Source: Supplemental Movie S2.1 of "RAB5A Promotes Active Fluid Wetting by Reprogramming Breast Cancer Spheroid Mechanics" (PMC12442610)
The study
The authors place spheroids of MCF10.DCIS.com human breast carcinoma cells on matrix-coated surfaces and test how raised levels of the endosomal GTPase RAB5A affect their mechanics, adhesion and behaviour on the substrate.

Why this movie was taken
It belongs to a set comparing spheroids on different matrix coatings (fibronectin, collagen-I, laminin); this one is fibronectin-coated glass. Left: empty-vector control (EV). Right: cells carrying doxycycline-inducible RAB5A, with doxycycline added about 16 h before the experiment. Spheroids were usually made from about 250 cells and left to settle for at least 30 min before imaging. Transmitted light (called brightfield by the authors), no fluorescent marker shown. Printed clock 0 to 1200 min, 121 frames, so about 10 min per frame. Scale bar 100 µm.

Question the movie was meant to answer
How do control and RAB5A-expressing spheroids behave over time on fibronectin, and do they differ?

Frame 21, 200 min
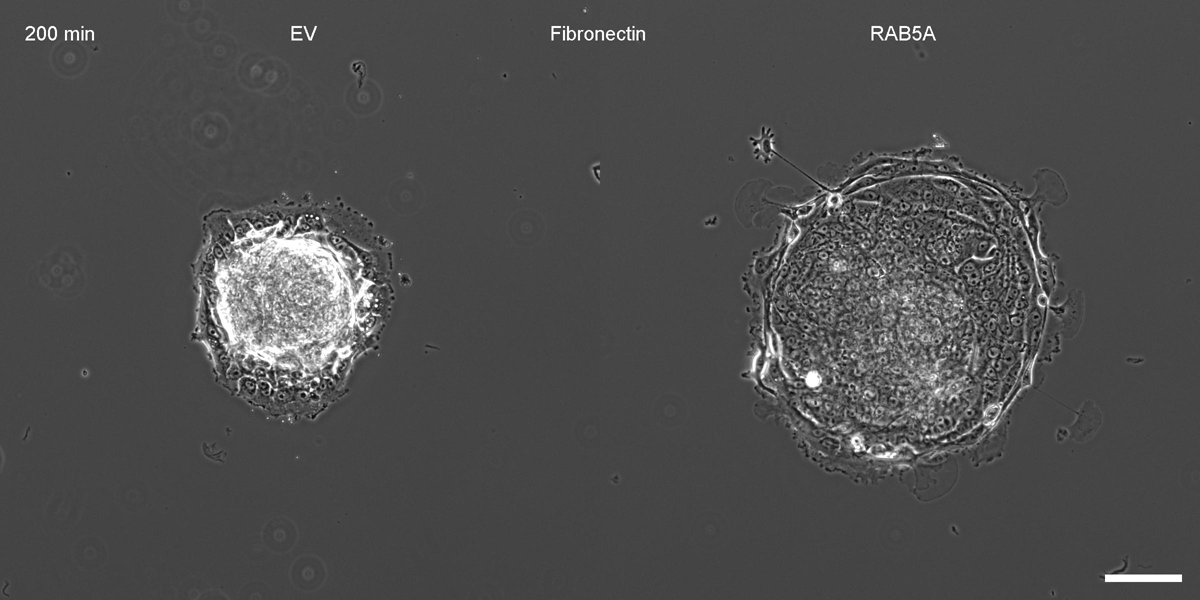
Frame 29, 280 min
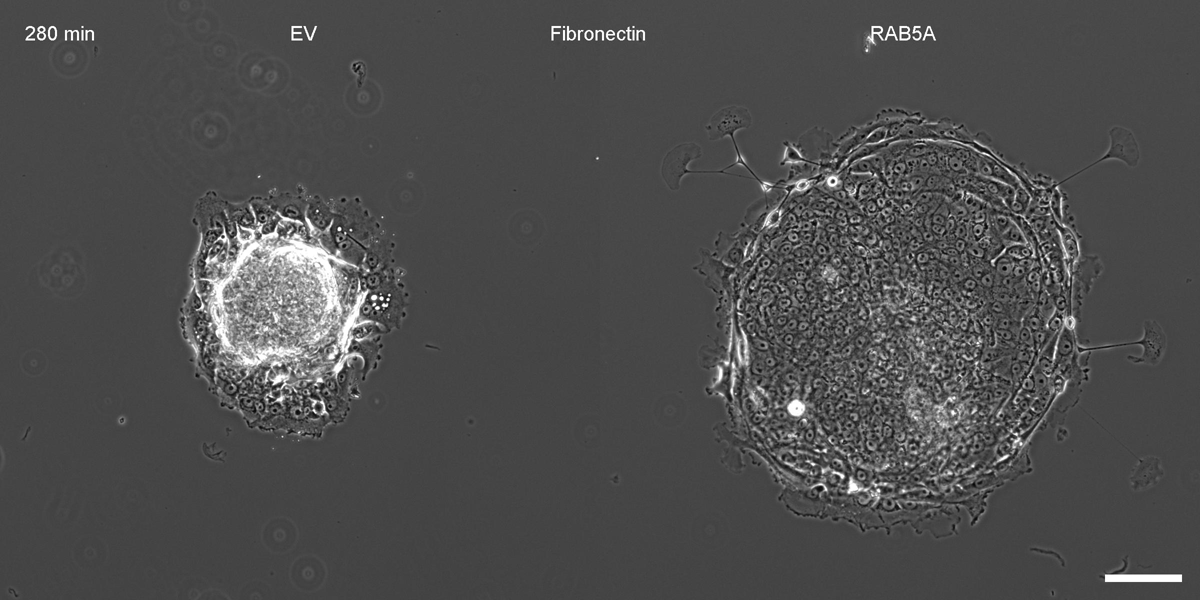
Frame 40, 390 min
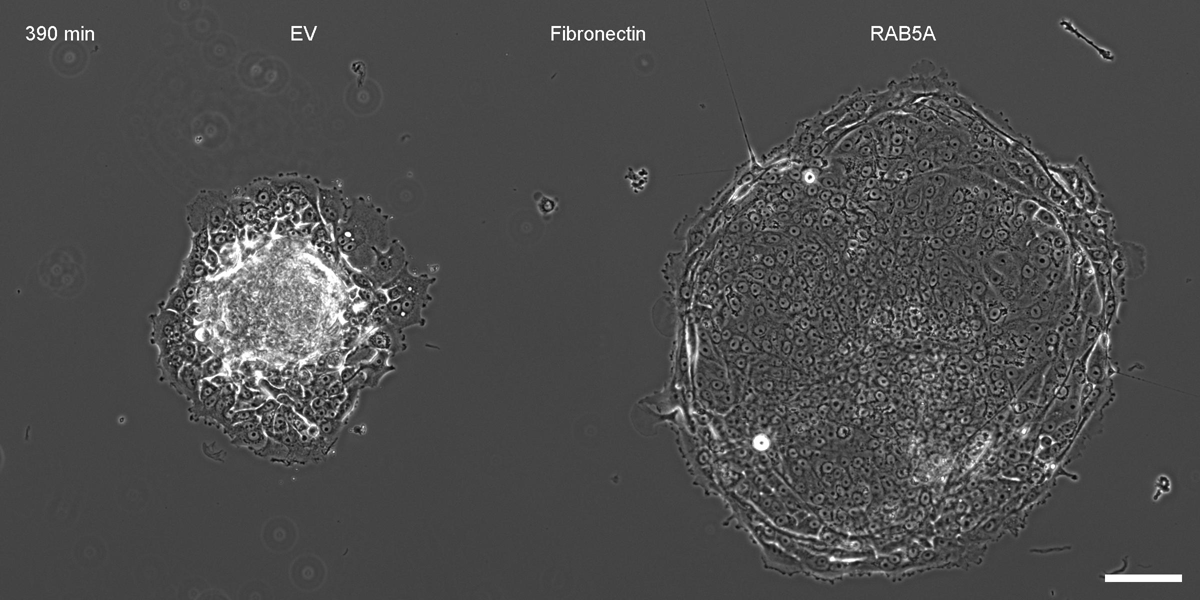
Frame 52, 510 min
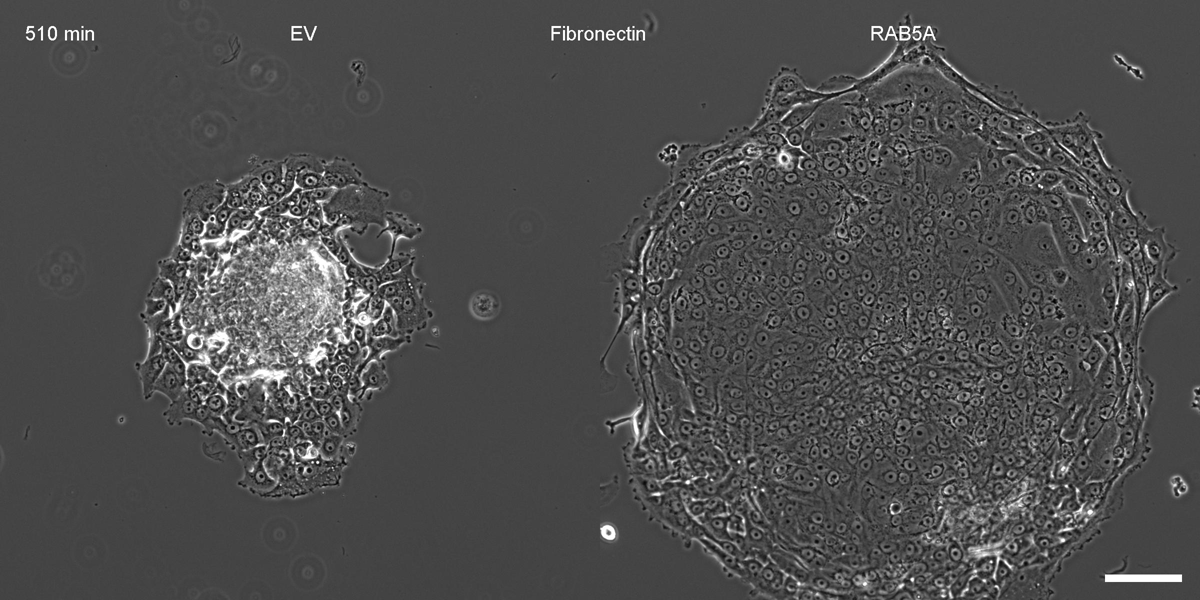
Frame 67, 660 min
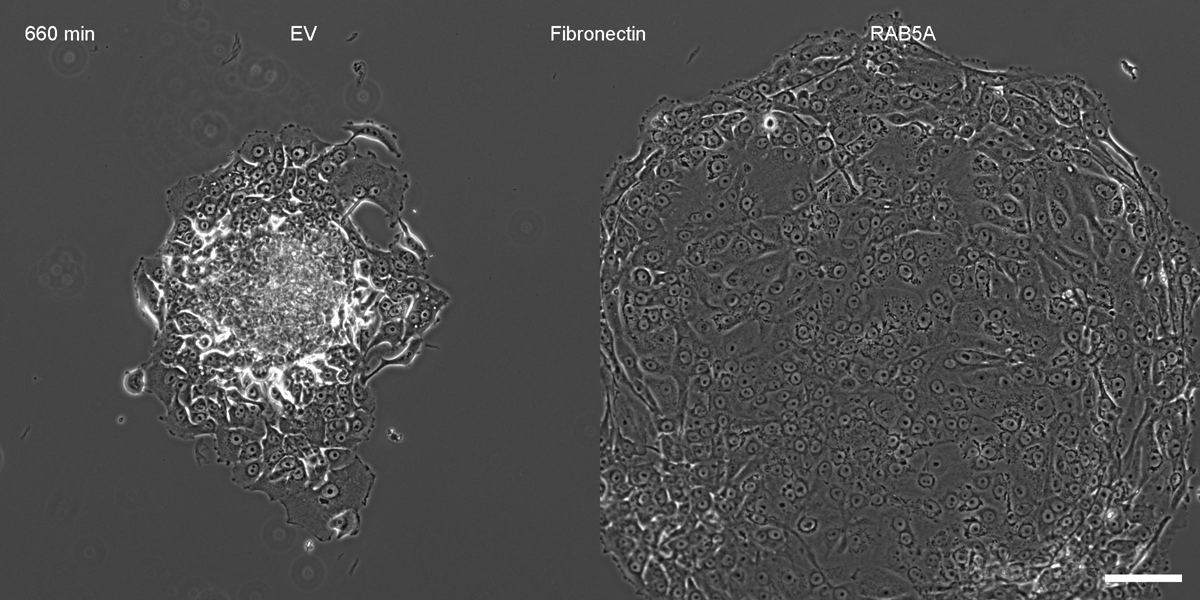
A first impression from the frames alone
A cell body at the base of a failed scout's stalk appears to stay round for about 16 h while the rim overtakes it. Seen: a round, refractile, ring-like body sits in the upper-left rim by 170-200 min, at the base of a stalk whose fan is shrinking to a spiky tip. A body of the same look occupies a slowly shifting position in every later contact-sheet frame to 1200 min. It starts in the margin and ends tens of µm inside. Inference: if it is one object, a cell that lost its leading fan may be unable to re-spread on fibronectin even though its neighbours spread fully. It would also be a natural marker: it moves outward until about 990 min and then slightly back, matching the reversal of tissue drift. A dead cell or an object riding on top is an ordinary alternative. The notes followed another perched round cell but not this one.

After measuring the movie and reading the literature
A rounded rim cell carried with the sheet
One cell at the edge of a spreading tumour-cell cluster balls up and is carried along with the sheet for about 17 hours, perhaps on top of it, but it is probably not the cell that had sent out the long arm next to it.

What cannot be settled comes first: the movie has no depth, membrane or viability signal, so whether this cell is on the sheet, inside a neighbour, alive or dead is inferred from outlines alone, in one cell.

What is seen is clear. In the RAB5A spheroid a single round, bright-ringed body can be followed in all 101 frames from 21 to 121, with no step above 5.1 pixels, and by eye back to about frame 16. The first reader was right that it is one object and that the rim leaves it behind: it lies about 45 µm from the free edge at frame 21 and about 125 µm at the end. It is not round throughout: at frames 55-63 it is pulled or squeezed to a point, then rounds again.

The explanation is not supported. The body begins as an elongated cell just inside the rim at frames 14-16 and rounds over 20-30 minutes. It comes to lie beneath the stalk's foot, but the stalk continues past it into the rim, and by frames 27-31 the two are separate. The shrunken fan re-attaches, shortens and rejoins the rim at 30-34, where a flat nucleated area is seen by 35-36. Of three scouts looked at, only this one has a lasting round body near its base; a round body beside the right scout lengthens and merges back, and the left scout retracts without one. Three cases are too few to exclude a link.

My best account, at about 60%, is that a neighbouring rim cell balled up and was carried on top. At least three flat nuclei lie beside or partly under it in turn, and at the end it overhangs the edge of a spread cell. That argues against one host having swallowed it, although the last 25 frames look much like that. It was probably not dead at the outset, but may have died later.

As a tissue marker it is only fair. Its steps correlate at about 0.8 with surrounding motion, yet slip is as large as a usual step, it lags the tissue early on, and after frame 97 body and tissue disagree in y. The late reversal is about 10 µm and is not confirmed.

No comparable rim cell was found in the other movies, but only two of four were searched by detector. The paper does not discuss the body in the passages read, though Figure 2b prints it at 6 h. Cells leaving an epithelial layer are well known. One unlabelled example adds little.

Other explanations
1. First reader's: the scout's own cell body, unable to re-spread after losing its fan (about 8%). For: it rounds under the stalk's foot at 17-20 while the fan shrinks at 16-20. Against: the stalk runs past it and the fan rejoins at 30-36. Test by other scouts, 3 looked at: 1 of 3 (this one) has a long-lasting round body near its base; on the right scout a round body (frames 20-41) lengthens and merges into the rim by about 50, though that fan was lost to view rather than seen to collapse; the left scout retracts with no lasting round body. Three scouts are too few to exclude a link.
2. Swallowed by another cell, cell-in-cell (about 15%). For: at 97-121 it lies beside a nucleus within one cell outline and moves with that cell. Against: earlier it passes several nuclei, and it overhangs the edge at 118-121.
3. Arrested in mitosis (about 5%). For: rounding within 20-30 min. Against: about 17 h with no division and no plate seen.
4. Dead from the start (about 3%). Against: elongated cell at 14-16, deformation at 55-63. Death LATER is quite possible (about 40%, compatible with the best explanation); a bright spot in the core from about frame 110 is not specific.
5. Several objects, or debris: rejected by tracking.
About 9% is left for something else.

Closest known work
PMC4337653 (opened), the nearest: its introduction states that live cells are squeezed out of crowded epithelia and later die by anoikis. Same: a rounded cell apparently out of the layer. Differs: crowding in a confluent layer, with an actin ring; here one rim cell of a spreading spheroid, with no actin, death or depth data. Left as new: only the place (advancing rim) and the about 17 h duration, in one cell.
PMC11378474 (opened): theory of live extrusion under compression, including loss of focal adhesions by the extruded cell. Differs: no spheroid rim, no movie.
PMC7349681 (abstract only): review of extrusion.
PMC12442610 (source, opened): same movie, event not discussed in the passages read.
Five of six searches were on extrusion, edge rounding or reintegration; no returned title or opening described a lost leader fan followed by lasting rounding.

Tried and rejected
Several different objects: rejected by tracking. A first brightness tracker had jumps near frames 59, 68 and 90 and was replaced by the ring-template one. Tissue flow by phase correlation failed on a software error and was redone with a masked search and a shift control; the result was mixed. Cell swallowed by a neighbour: suggested by late frames, weakened by earlier passage over several nuclei, not excluded. The other perched round cell (lower left, tracked at 18-50) is gone by 54; whether it re-spread or detached was not resolved. Detected round bodies at frames 33-45 and 74-90 (RAB5A) and both EV ones were not followed to their fate.

